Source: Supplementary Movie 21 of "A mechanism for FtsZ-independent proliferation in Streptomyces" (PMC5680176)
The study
The authors deleted ftsZ, the gene for the tubulin-like protein that directs bacterial cell division and cross-wall formation, in Streptomyces venezuelae, a bacterium that grows as branching hyphae. They film how wild-type and mutant mycelium responds to mechanical or enzymatic damage.

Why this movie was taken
It belongs to the lysozyme-pulsing experiments on the ΔftsZ mutant. Mechanically made fragments were loaded in a CellASIC ONIX microfluidic chamber and grown in TSB medium at about 32 °C. In these experiments four 20-min lysozyme pulses were given (two at 10 µg/ml, then two at 100 µg/ml), with lysozyme-free medium between them. Single greyscale panel, apparently phase contrast, ×100 objective, no fluorescent marker; the authors use phase-dark versus phase-pale appearance to tell intact from lysed hyphae. The fixed square shapes and large edges are not named in the paper. The companion movie was taken every 5 min; the interval here is probably the same but was not confirmed. No clock, pulse marks or scale bar are visible in the two frames seen.

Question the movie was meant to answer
What happens to the mutant mycelium, and to its different parts, during and after the lysozyme pulses?

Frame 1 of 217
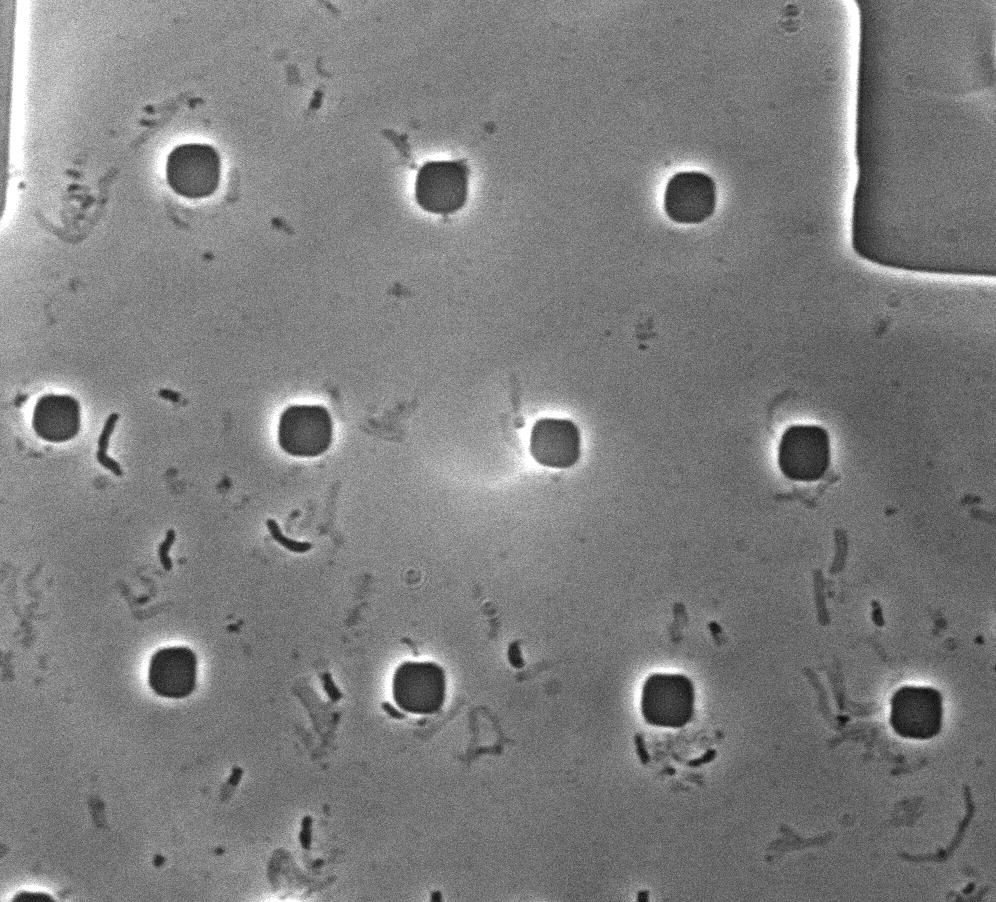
The mycelium here is Streptomyces venezuelae lacking FtsZ, and mechanical shearing has just reduced it to fragments. Streptomyces hyphae normally extend by inserting new wall at their tips, start side branches that become new tips, and use FtsZ to build occasional cross-walls. Without those walls, a hypha should be one continuous cytoplasm, so a single breach could empty all of it under turgor. Lysozyme will test this by cutting peptidoglycan, and the lysozyme-free intervals will show which parts can rebuild and regrow.

The damage from shearing is already uneven. Short, straight or bent phase-dark pieces have kept dense cytoplasm and are probably the viable ones, while many pale, collapsed outlines are ghosts that have lost their contents. Several small dark segments continue directly into a pale stretch, which suggests that cytoplasm was retained on one side of a boundary while the neighbouring part emptied. Something other than an FtsZ-built septum would have to seal that boundary; cross-membranes described in other Streptomyces work are one candidate, though phase contrast cannot show them, and condensed cytoplasm or overlapping debris could look similar.

No fragment yet carries an obvious branch or long outgrowth, so this looks like the starting inoculum before regrowth. A single frame cannot show which dark pieces are alive.

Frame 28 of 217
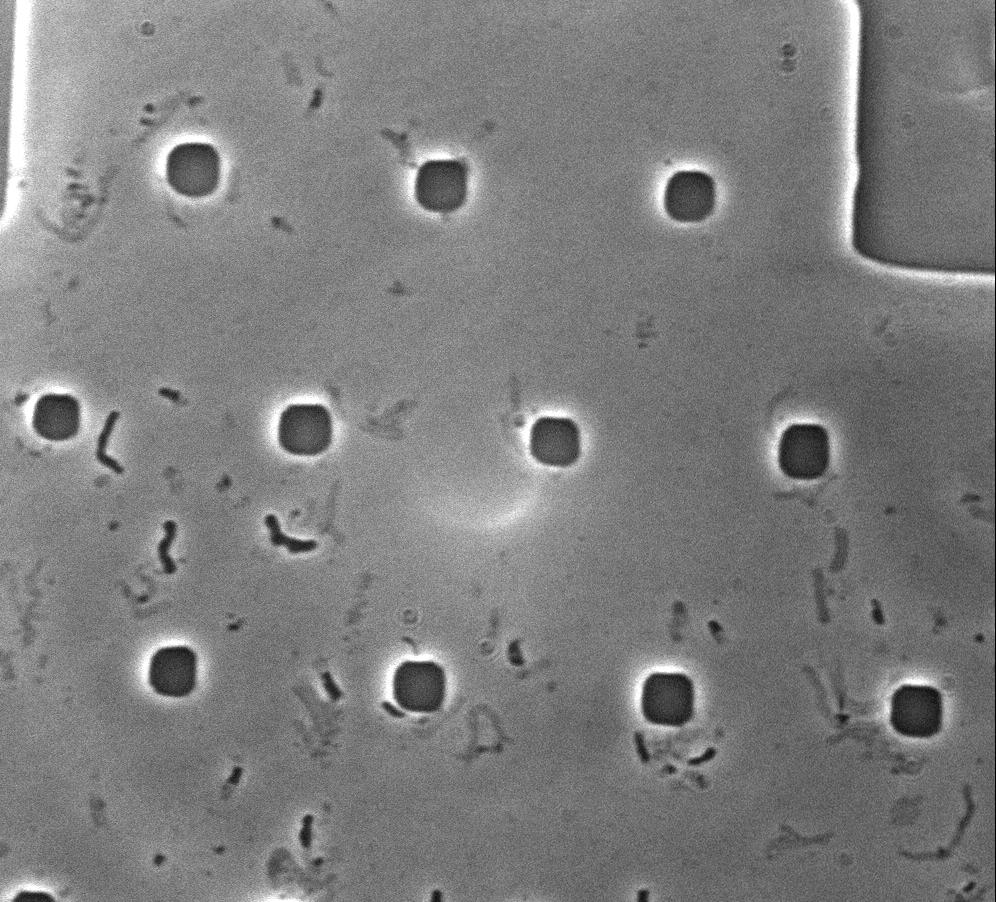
Two of the sheared fragments are restarting growth, so cells lacking FtsZ can resume building wall after mechanical damage. The curved fragment holds its outline at first, then thickens at its ends and becomes knobbly, with a small bulge along its flank. The short sinuous fragment nearby lengthens at both ends, which are now rounded and broader. Both stay phase-dark, so their cytoplasm is retained while they enlarge. They are probably setting up new growth sites after a lag; in Streptomyces, DivIVA marks such sites and recruits wall synthesis, but it is not labelled here. Wall softened by lysozyme could also bulge, although the end-on lengthening favours growth, and no pulse timing is visible.

The longer bent fragment and most short dark pieces barely change, so phase-dark contents alone were too generous a sign of viability in my first note. These may be dormant or dead. The pale ghosts do not refill or grow.

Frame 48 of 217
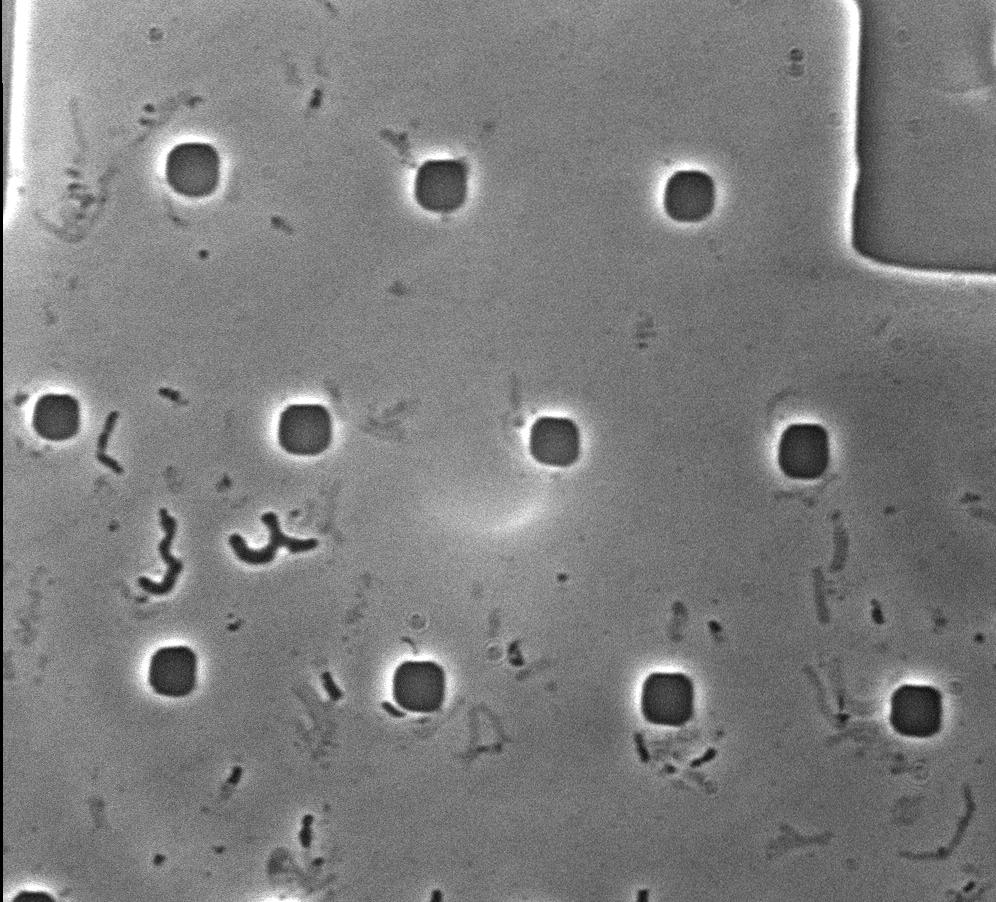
The curved fragment has turned its flank bulge into a true side branch, which supports growth rather than lysozyme swelling as the cause of that bulge. The branch first stands out as a blunt stub, then lengthens faster and arcs round until it roughly matches the parent fragment's length, while the two older arms barely extend. Wall synthesis is therefore concentrated at the new tip, probably around a DivIVA-based growth complex, so branching needs no FtsZ. The sinuous fragment roughly doubles in length, mostly at one end, which hooks sideways; its other end adds a little, narrower growth. The curving probably reflects uneven wall insertion around the tip.

Both cells remain phase-dark throughout, so their envelopes hold turgor. Either lysozyme has not yet arrived or the dose is tolerated; these frames cannot distinguish the two. The longer bent fragment and the other short dark pieces still do not grow, leaving these two as the only clear regrowing cells.

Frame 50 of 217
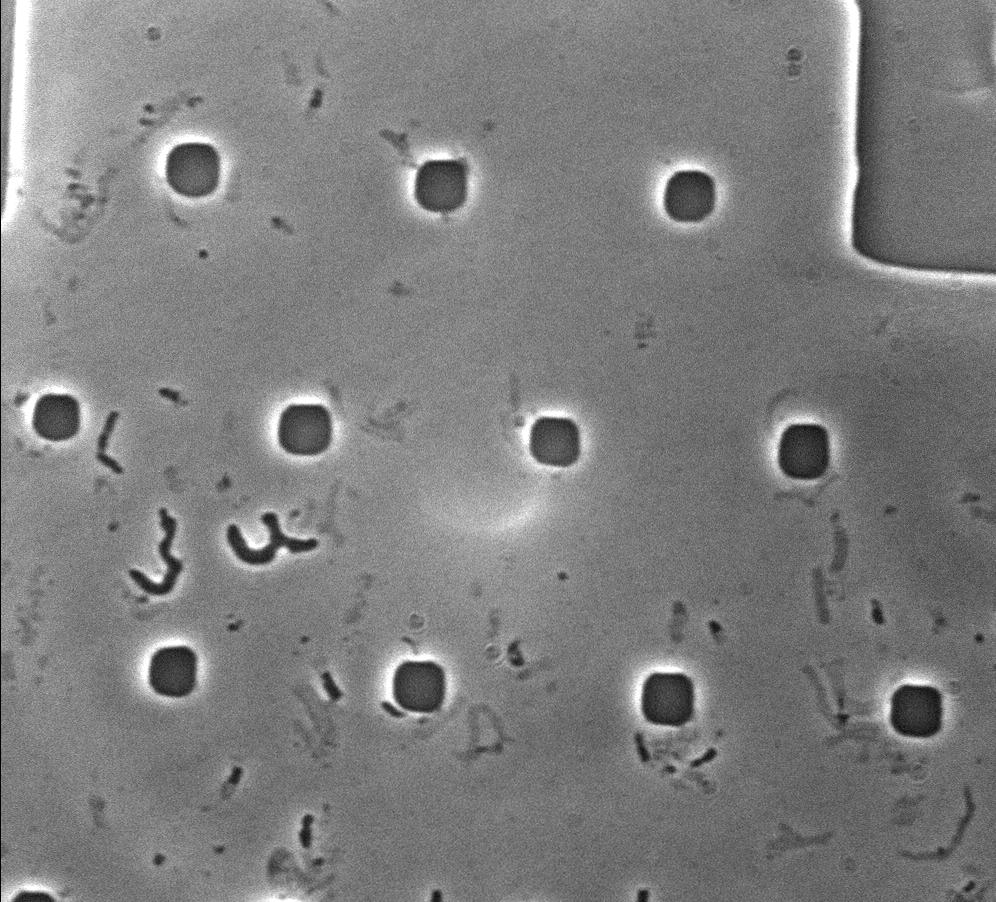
The two regrowing cells keep extending by tip growth, each at one dominant tip. The side branch of the curved fragment and the hooked end of the sinuous fragment each advance by a little less than one cell width, in similar steps across the interval. Each continues its existing bend. The rest of both outlines, including the curved fragment's older arms and the sinuous fragment's opposite end, stays essentially fixed. New wall is thus being added at or near the tip while the older wall behind it holds its shape, as expected if a DivIVA-based complex travels with each tip.

This steady, local advance is hard to explain by wall softening, which should also widen the flanks or round up the tips. Both cells remain phase-dark, so neither shows lysozyme damage yet, though pulse timing is still unknown. The other dark fragments and the ghosts do not change.

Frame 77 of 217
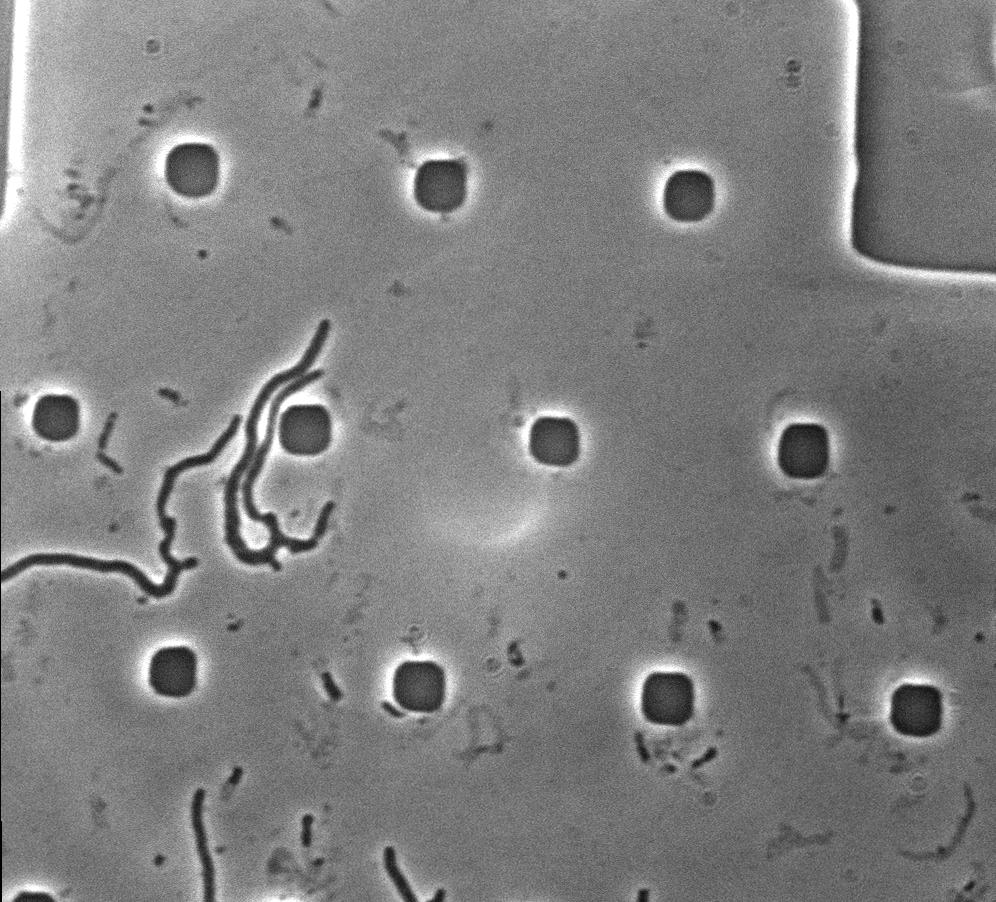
The fragments have moved from one dominant tip each to multi-tip outgrowth, so mycelium lacking FtsZ can build an extending, branching network. The leading tips never visibly stall: the sinuous fragment's hooked end straightens its course and runs out of view, while the curved fragment's side branch lengthens at a quickening pace. The quiet ends then switch on in turn. The sinuous fragment's opposite end and one older arm of the curved fragment start first, and the curved fragment's third arm follows later. By the end, a short new stub has appeared on the old part of each fragment. Probably biomass and wall-precursor supply now support more tips, with DivIVA-type growth complexes assembling at each.

Two dark hyphae also enter from the lower edge, so these fragments were not the only regrowing cells nearby. All growing hyphae stay phase-dark with smooth flanks, showing no lysis. The longer bent fragment still does not grow and looks slightly thinner and paler, possibly a slow loss of contents.

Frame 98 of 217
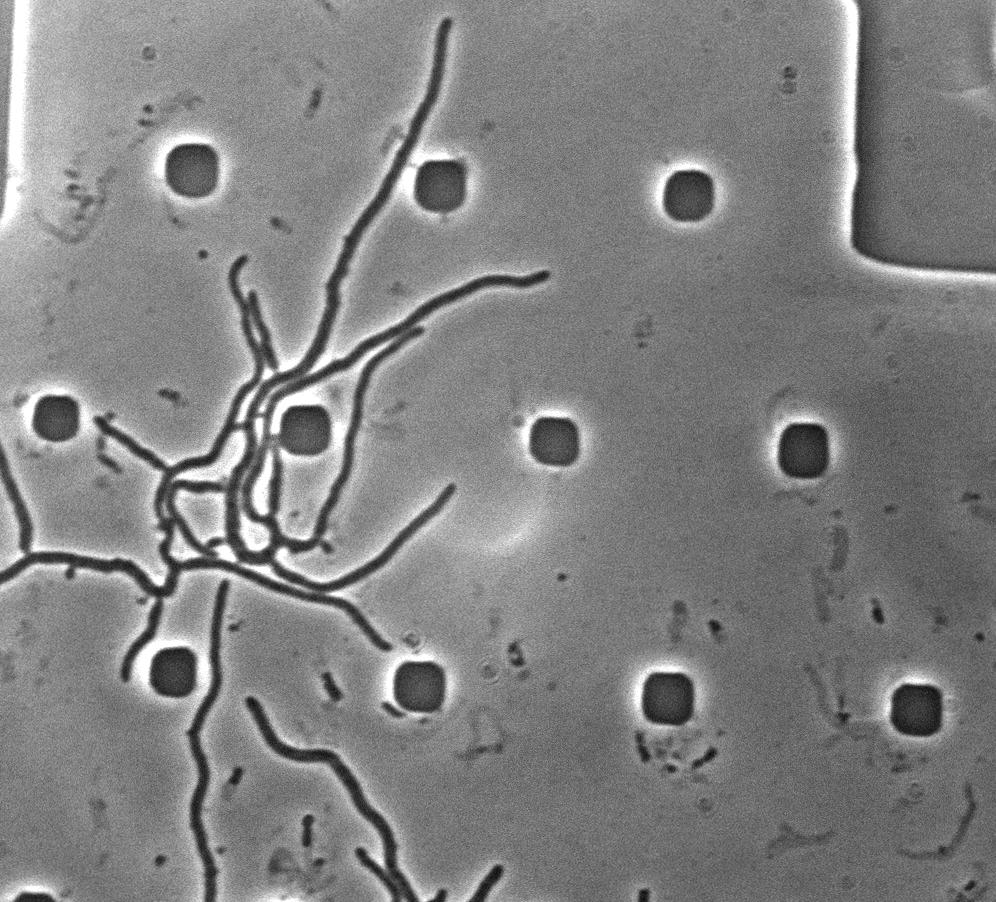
The mycelium has moved into repeated lateral branching, so the FtsZ-less cells now supply many tips at once. The short stubs left on the older wall of both fragments have become long hyphae. Further buds appear one after another well behind the leading tips, several at bends, and each becomes a narrow branch. New polarity sites, probably DivIVA clusters, are therefore forming in wall that had stopped growing.

Branching does not slow the leaders: the curved fragment's original side branch still accelerates, gaining about a fifth in pace over this interval and advancing more than one hyphal width per frame, three or more times its pace around frame 50. That suggests precursor supply is keeping up. The older hyphae stay in place, so extension remains at the tips. One curved-fragment branch turns alongside the neighbouring hypha on reaching it, probably by mechanical deflection; fusion is not evident.

Nothing pales or bulges, so lysozyme has either not arrived or is tolerated. If cytoplasm is largely continuous, this network now has much to lose from one breach. The small inert fragments still do not grow.

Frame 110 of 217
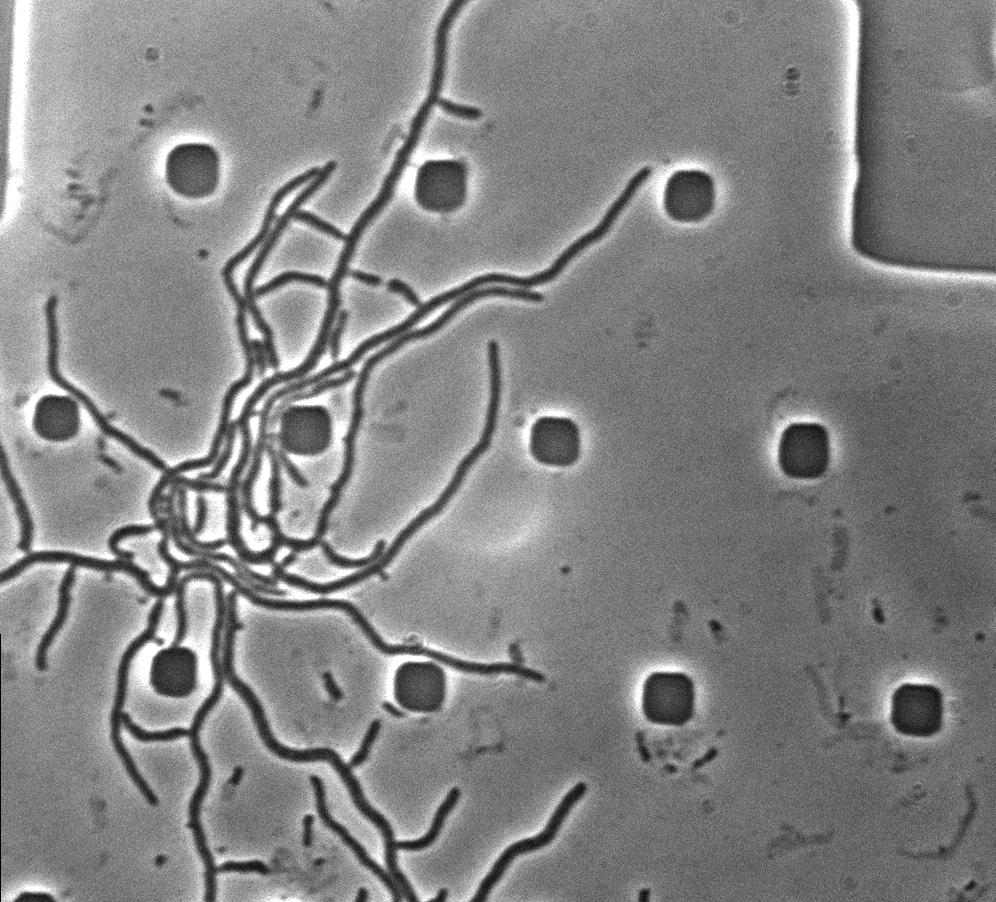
The mycelium is filling in behind its advancing edge. On the long upward hypha, which has now left the field, buds open first on older wall and only later on a younger stretch farther out. That order fits the tip-focus splitting known from other Streptomyces work, where an advancing DivIVA cluster sheds small foci that later start branches, though DivIVA is not seen here. A neighbouring leader still extends in nearly equal steps, so the new branches are not visibly slowing it.

Tips are also steered by contact. One hypha rising from below meets the network, bends over and grows back down beside its own shaft, while a second reaches that shaft and follows it. Several side branches end against or cross other hyphae; this need not mean fusion.

Some young strands in the tangle look grey while still extending, probably because they lie out of focus. No established hypha empties or bulges, so there is still no visible lysozyme damage.

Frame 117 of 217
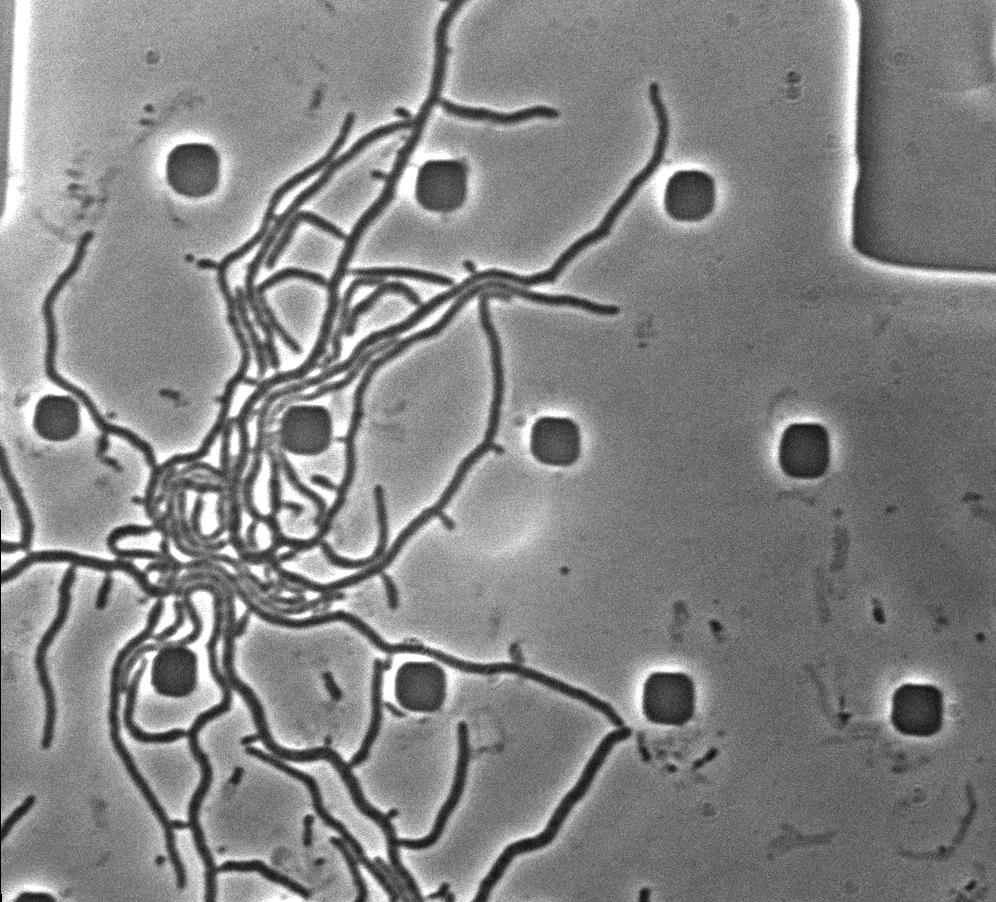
The mycelium is still expanding and filling in at the same time, with no lysis visible. The arching hypha beside the tangle opens buds in sequence: its oldest, nearest the base, is already a short branch, the next is shorter, and the one farthest out has only just emerged. This supports my earlier reading that branching sites are laid down behind the advancing tip, as DivIVA focus splitting would do, and mature with wall age.

Leading tips keep a near-even pace of roughly one hyphal width per frame. One bends sharply near a chamber post without clearly touching it, so uneven wall insertion may be turning it. The arching hypha runs into a neighbour, and two outer hyphae from opposite directions meet almost tip to tip by the end. Whether they will stop, deflect or cross is not yet clear, and contact alone does not show fusion.

In the crowded centre, new strands coil around older ones. Established hyphae stay phase-dark, so their envelopes still hold turgor.

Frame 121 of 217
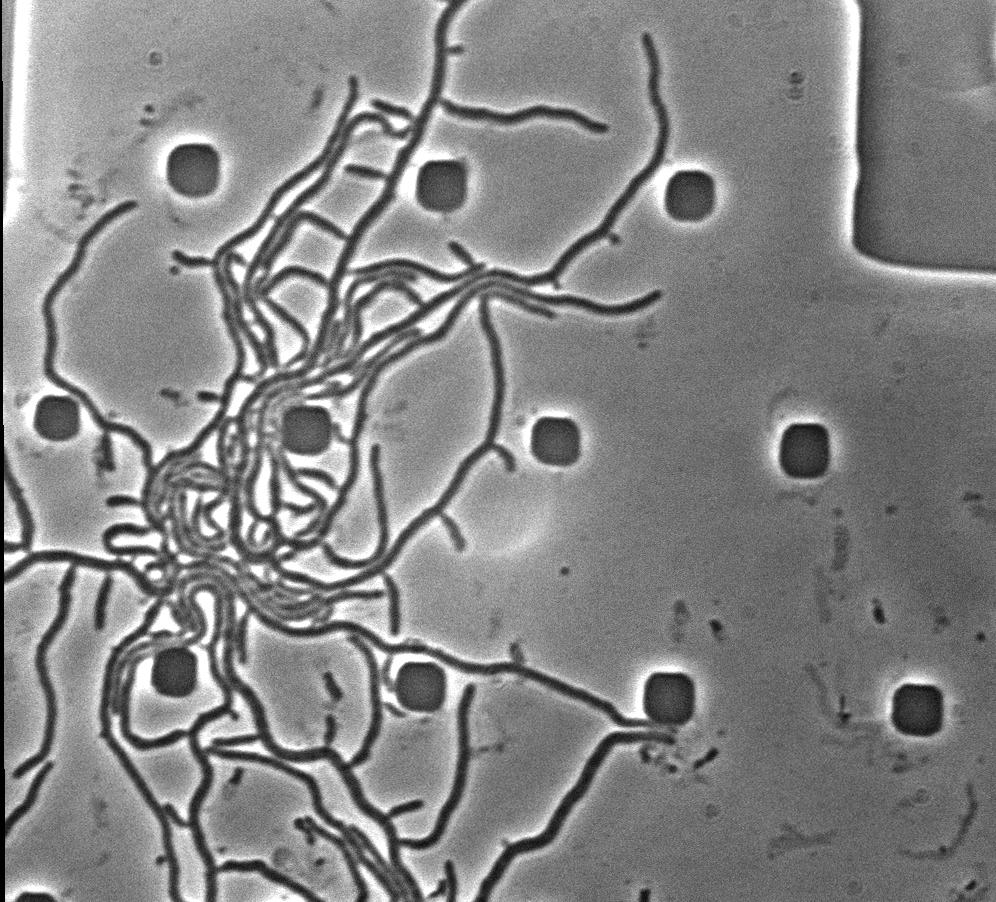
The mycelium resolves its tip-to-tip encounter by deflection. The two outer hyphae, which came from opposite directions, turn onto the same heading and run side by side toward the chamber post, with a narrow gap between them. Contact has therefore not led to fusion or arrest here; each tip probably keeps building wall while the obstacle bends its path. A second pair near the edge of the field likewise meets and slips past.

Long leading tips still advance about one hyphal width per frame, while the three young branches of the arching hypha grow at roughly half that pace. In other Streptomyces work, new tips accelerate as they mature; smaller DivIVA-based growth complexes or limited precursor supply could explain the lag here. Fresh buds open behind two of the leading tips, and existing buds lengthen into branches.

Every established hypha stays phase-dark and unswollen, so there is still no visible lysozyme damage.

